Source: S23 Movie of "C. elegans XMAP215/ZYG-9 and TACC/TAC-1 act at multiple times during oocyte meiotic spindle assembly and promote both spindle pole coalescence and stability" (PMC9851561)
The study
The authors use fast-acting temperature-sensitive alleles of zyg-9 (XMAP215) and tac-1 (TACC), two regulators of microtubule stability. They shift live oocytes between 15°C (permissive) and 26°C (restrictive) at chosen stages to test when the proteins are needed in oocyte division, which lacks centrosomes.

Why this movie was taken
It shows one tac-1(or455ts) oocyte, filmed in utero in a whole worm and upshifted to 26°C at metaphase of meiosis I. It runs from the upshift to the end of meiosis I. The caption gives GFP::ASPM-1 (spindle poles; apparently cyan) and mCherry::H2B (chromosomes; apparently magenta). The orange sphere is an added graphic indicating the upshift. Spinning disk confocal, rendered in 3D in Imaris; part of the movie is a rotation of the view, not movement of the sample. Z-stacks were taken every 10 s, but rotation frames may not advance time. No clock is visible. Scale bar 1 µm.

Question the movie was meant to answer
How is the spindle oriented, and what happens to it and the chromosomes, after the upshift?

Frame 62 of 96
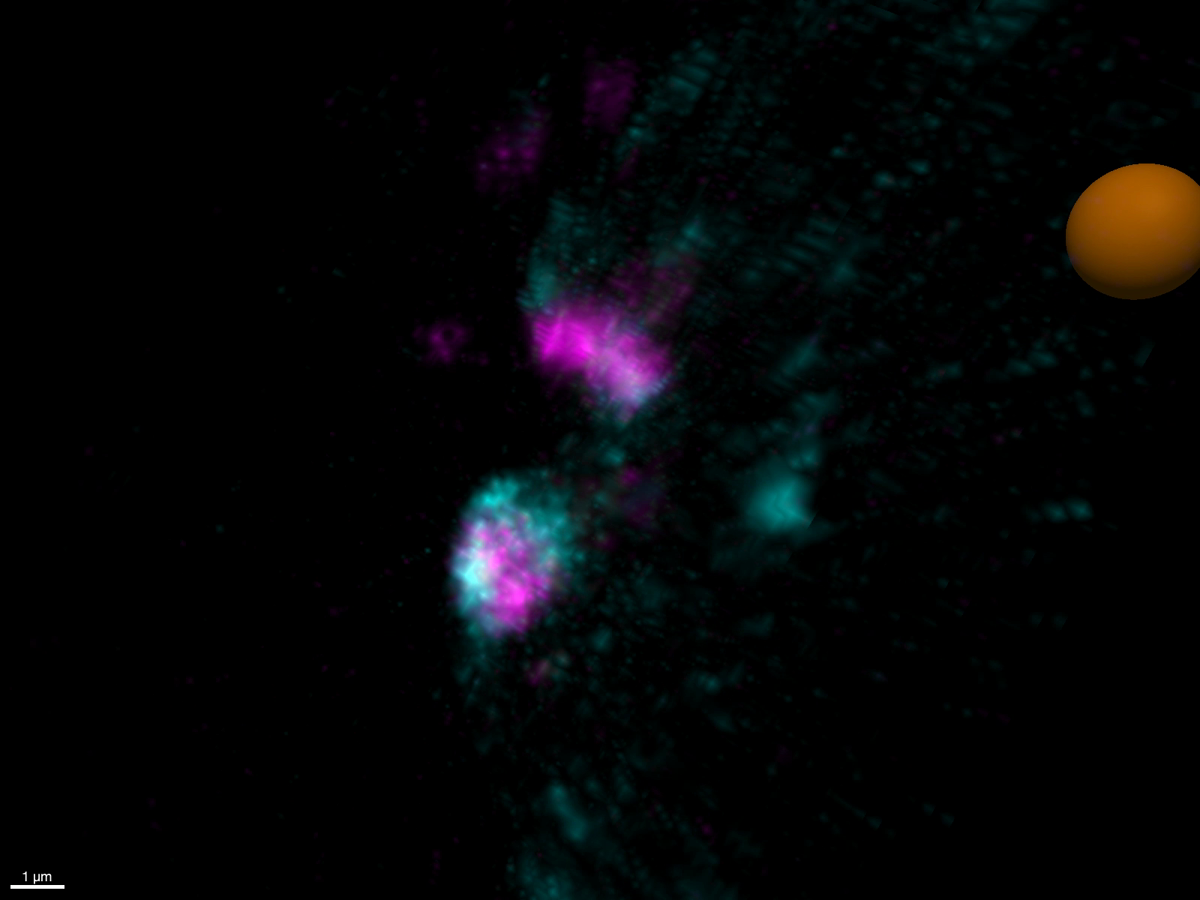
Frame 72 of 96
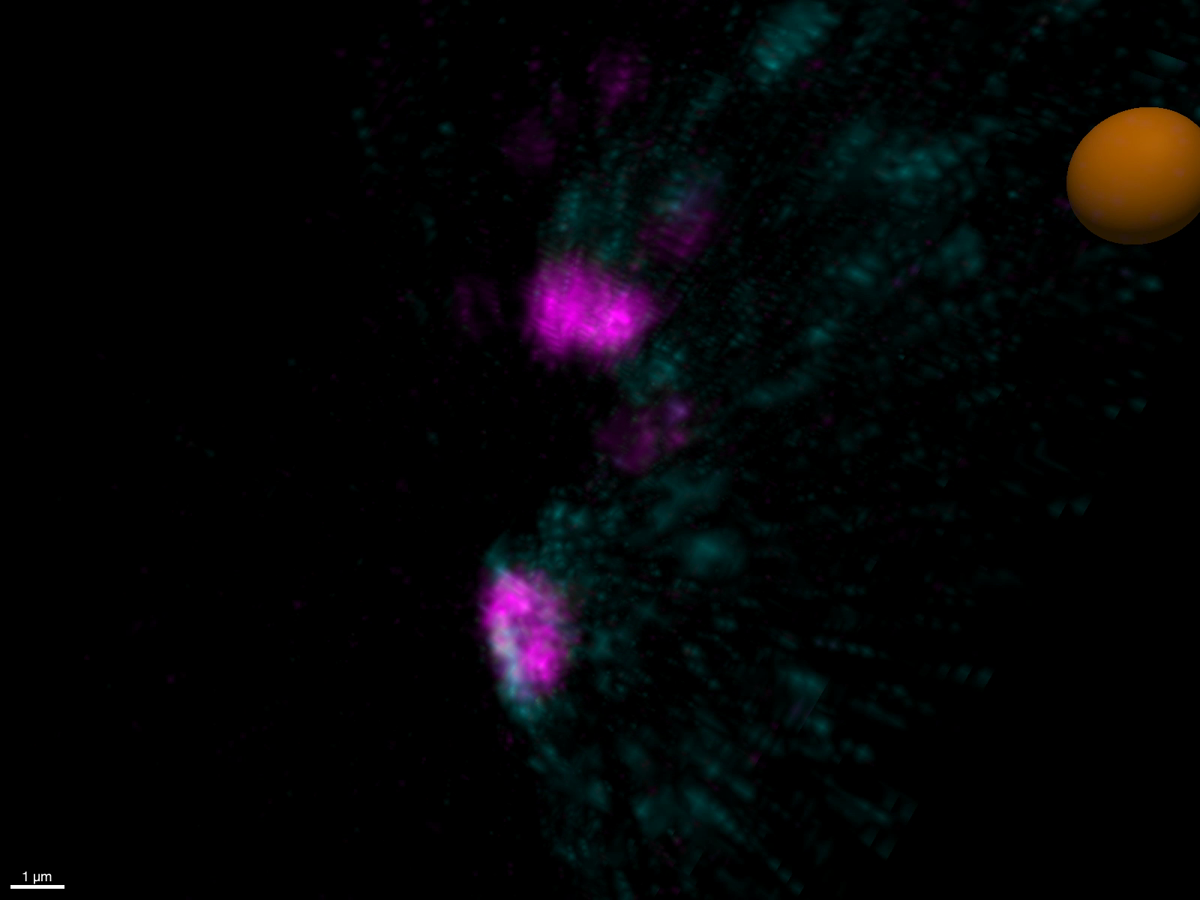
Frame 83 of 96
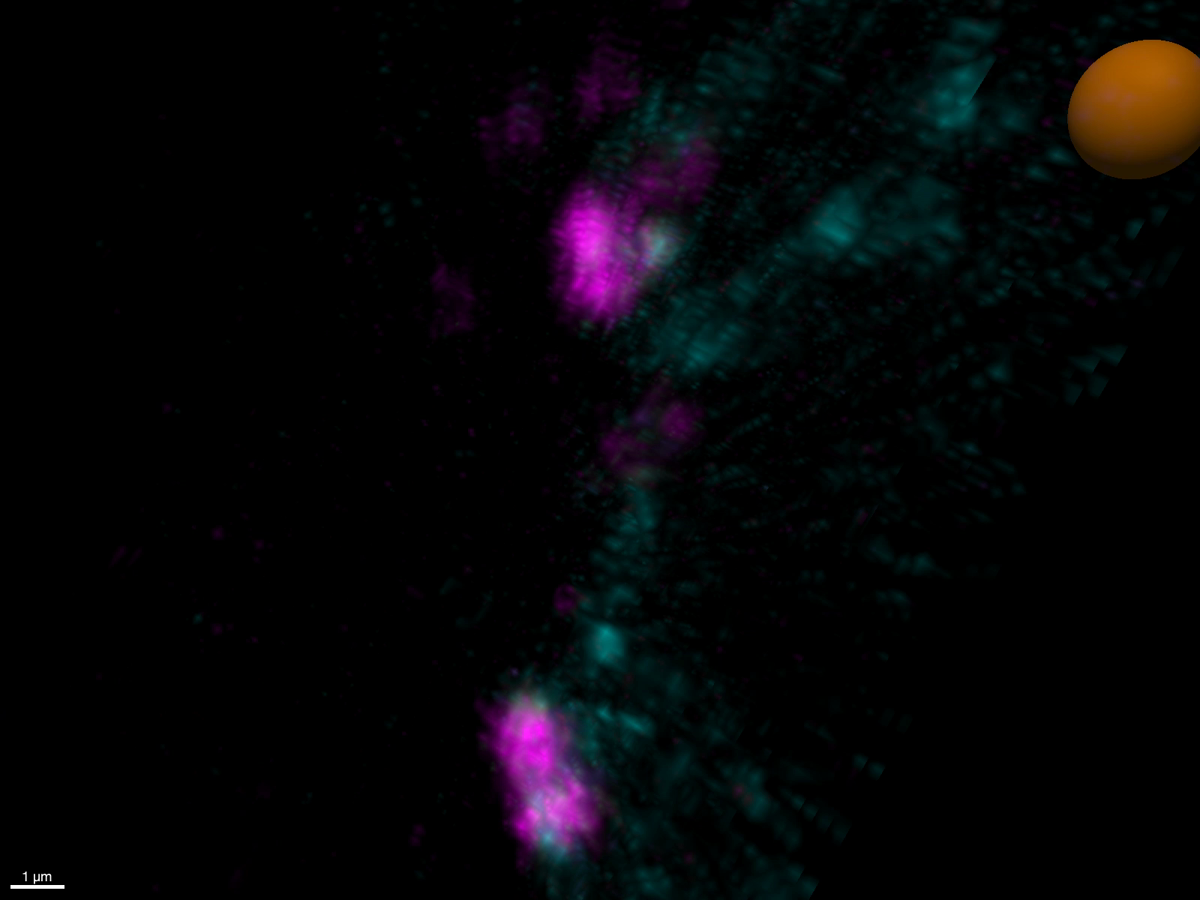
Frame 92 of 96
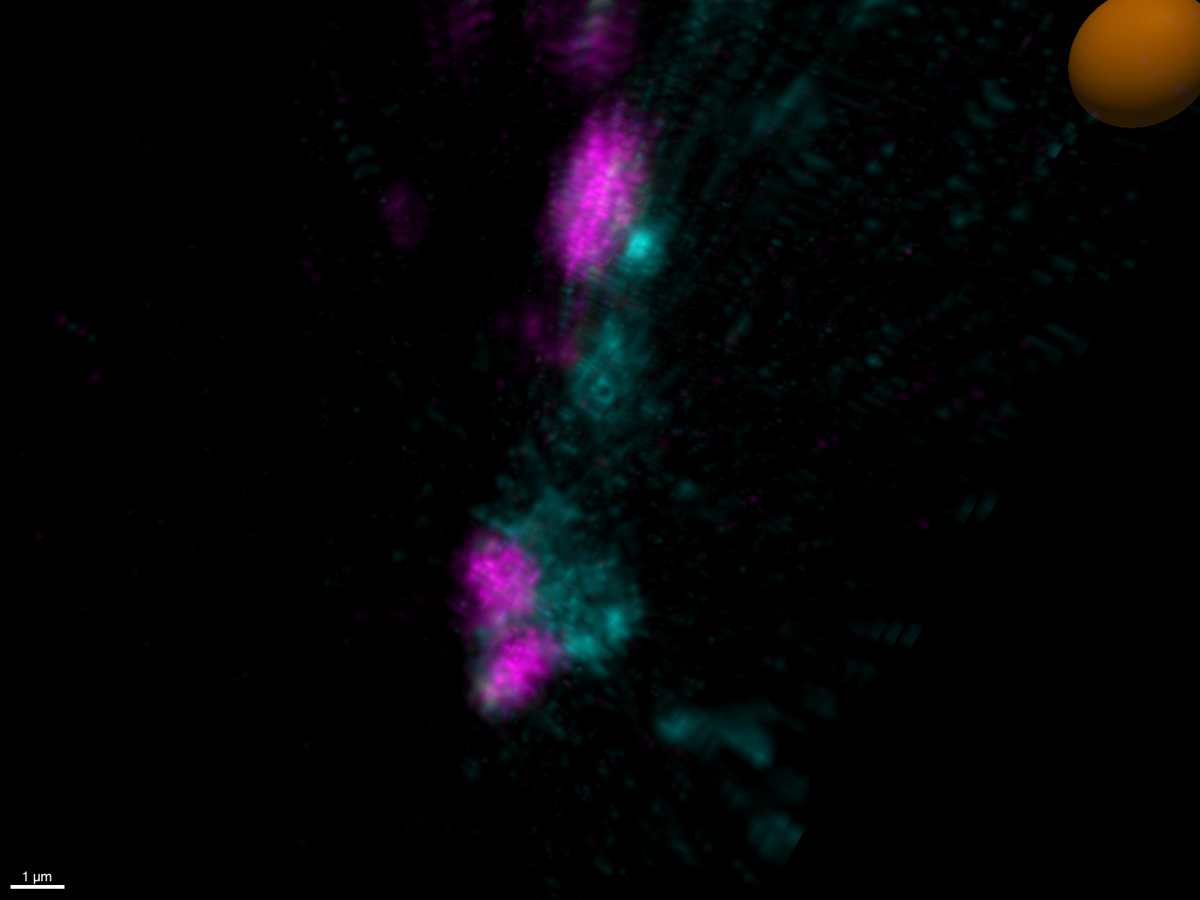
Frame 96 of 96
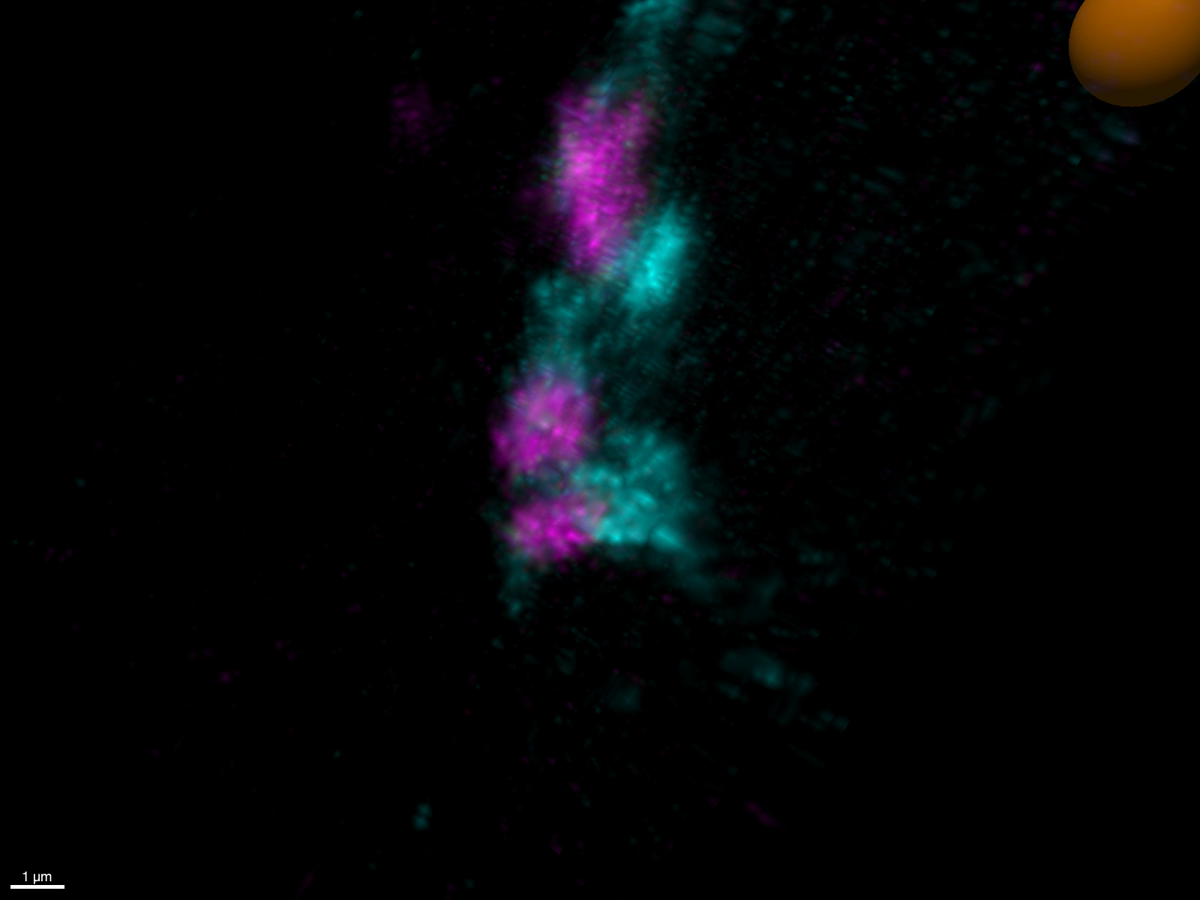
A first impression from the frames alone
Separated homolog sets come back together faster than they moved apart. Seen: the sets' centres fall from about 10 to about 5.5-6 µm apart over about 10 frames, while ASPM-1 brightens beside both and faint signal fills the gap. At 10 s per frame this is about 2.5-3.5 µm/min, against roughly 2 µm/min for the preceding elongation. Inference: a rate at least as fast as elongation suggests active pulling by one shared ASPM-1-rich network rather than passive relaxation. It would put both genomes into one meiosis II spindle and could cause polyploidy. Tilt into depth could give part of the shortening.

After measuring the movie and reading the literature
Chromosome sets reunite after failed polar body extrusion
In two of two filmed mutant worm eggs that failed to throw out a polar body and could be followed long enough, the two separated chromosome sets came back to about half their greatest distance; what moves them was not tested.

What cannot be settled here comes first: no membrane or myosin marker, no force test and no original stacks, so cause and exact 3D distance are untested. The return is measured in two oocytes, both chosen by the authors as examples of defects.

When a worm oocyte finishes meiosis I, half its chromosomes should leave in a polar body. In this tac-1 oocyte the spindle failed to turn and extrusion failed. The two sets then came back. Their separation rose from 2.3 µm to 10.25 µm at frame 86 and fell to 5.4 µm by frame 96, 100 s later; published times support 10 s per frame. The return averaged 2.7 µm/min against 1.1 for most of the elongation, but elongation peaked at 3.0 µm/min, so the speed contrast is softer than stated.

Projection is an unlikely main cause. Two outside spots kept their spacing (3.65 ± 0.20 µm) to frame 93, and the sets looked longer, not shorter. Against this, the spots slide relative to the sets and the spacing test misses the last three frames.

S24, a zyg-9 oocyte, repeats it: 6.7 to 3.5 µm at 1.0-1.7 µm/min while a nearby object showed no matching trend. That makes 2 of 2 scoreable failed-extrusion oocytes. S1, an unmatched control viewed by eye, shows no return; three movies could not be scored.

The reader inferred pulling by one shared network. A bridge of ASPM-1 or tubulin signal is seen in both oocytes, and in S24 most of it appears before the main approach, although a slight fall began as it rose. In S23 the cytoplasm edge between the sets was also dented inward by over 1 µm in frames 74-83 and nearly flat by 84-88, around the turn. Related papers describe furrows that push chromosomes apart (cls-2) or regress (zyg-9). But the dent was already shallowing during the fastest elongation, so I do not claim that it drove the burst. Dent relaxation followed by microtubule-driven approach is the best account, at about 55%.

A shared meiosis II spindle is not shown: S23 ends first, and in S24 two groups stay 3.5-3.8 µm apart.

The paper reports extrusion failure, but Fig 7D skips the excursion and return. Fig 5, S9 and S10 were not opened. The nearest known result opened is merging of cortex-bound chromosomes into the meiosis II spindle in 5/16 RAN-3-depleted and 1/10 control films. What is left as new is the time course, the genotype and the dent: a new case of a known kind.

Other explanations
1. Active pulling alone by one shared ASPM-1/microtubule network (reader's view). For: bridge signal, late acceleration, tubulin before the main fall in S24. Against: speed does not discriminate; S24 returned at only 1.0-1.7 µm/min; the dent flattens at the turn. About 20%.
2. Passive recoil after furrow regression, bridge a consequence. For: dent timing. Against: fastest approach 50-100 s later; in S24 most tubulin precedes the main fall. About 15%.
3. Projection, tilt or oocyte roll as the main cause. For: outside spots slide; spot test does not reach f94-96. Against: constant spot spacing to f93, lengthening sets, and S24's rotated view showing adjacent sets. About 10%.
4. Both sets in one meiosis II spindle, polyploidy. Not shown: S23 ends too early; in S24 (1 of 1) two groups persist 3.5-3.8 µm apart with microtubules around each.

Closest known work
Nearest, PMC11042349 (opened): cortex-bound anaphase I chromosomes merged into the metaphase II spindle in 5/16 RAN-3-depleted and 1/10 control films. Same: C. elegans sets reunite after failed first extrusion. Left as new: this genotype, the measured time course, the dent. Its journal version PMC11222656 was seen in search only.
PMC7571700 (opened): in cls-2 oocytes single furrows push chromosomes apart; in mei-1 knockdown furrows regress and release chromosomes back. Likely the same mechanics; no return trace seen.
PMC10569601 (opened): klp-7, zyg-9 and cls-2 rings often become one prominent furrow that regresses. tac-1 and set return not seen in passages.
PMC10156168 (opened): PLK-1; no return seen.

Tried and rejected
Whole-view zoom, tilt or perspective as main cause: unlikely to f93 by outside-spot spacing, and to f96 only by set lengths. Wrong time base: rejected by Fig 7D times. Threshold artefact: three thresholds agree. Mid-gap ASPM-1 in S23 as proof that the bridge comes first: rejected, sets enter the box; the S23 cyan trace plotted in a check used the wrong data column and is not used. S19, S20, S22 as negatives: rejected, not scoreable. Rate as proof of pulling: rejected. Furrow push as cause of the elongation burst: not established, because the dent was shallowing then. Faint spot between the sets as a lagging chromosome: not established; it moves with the dent.

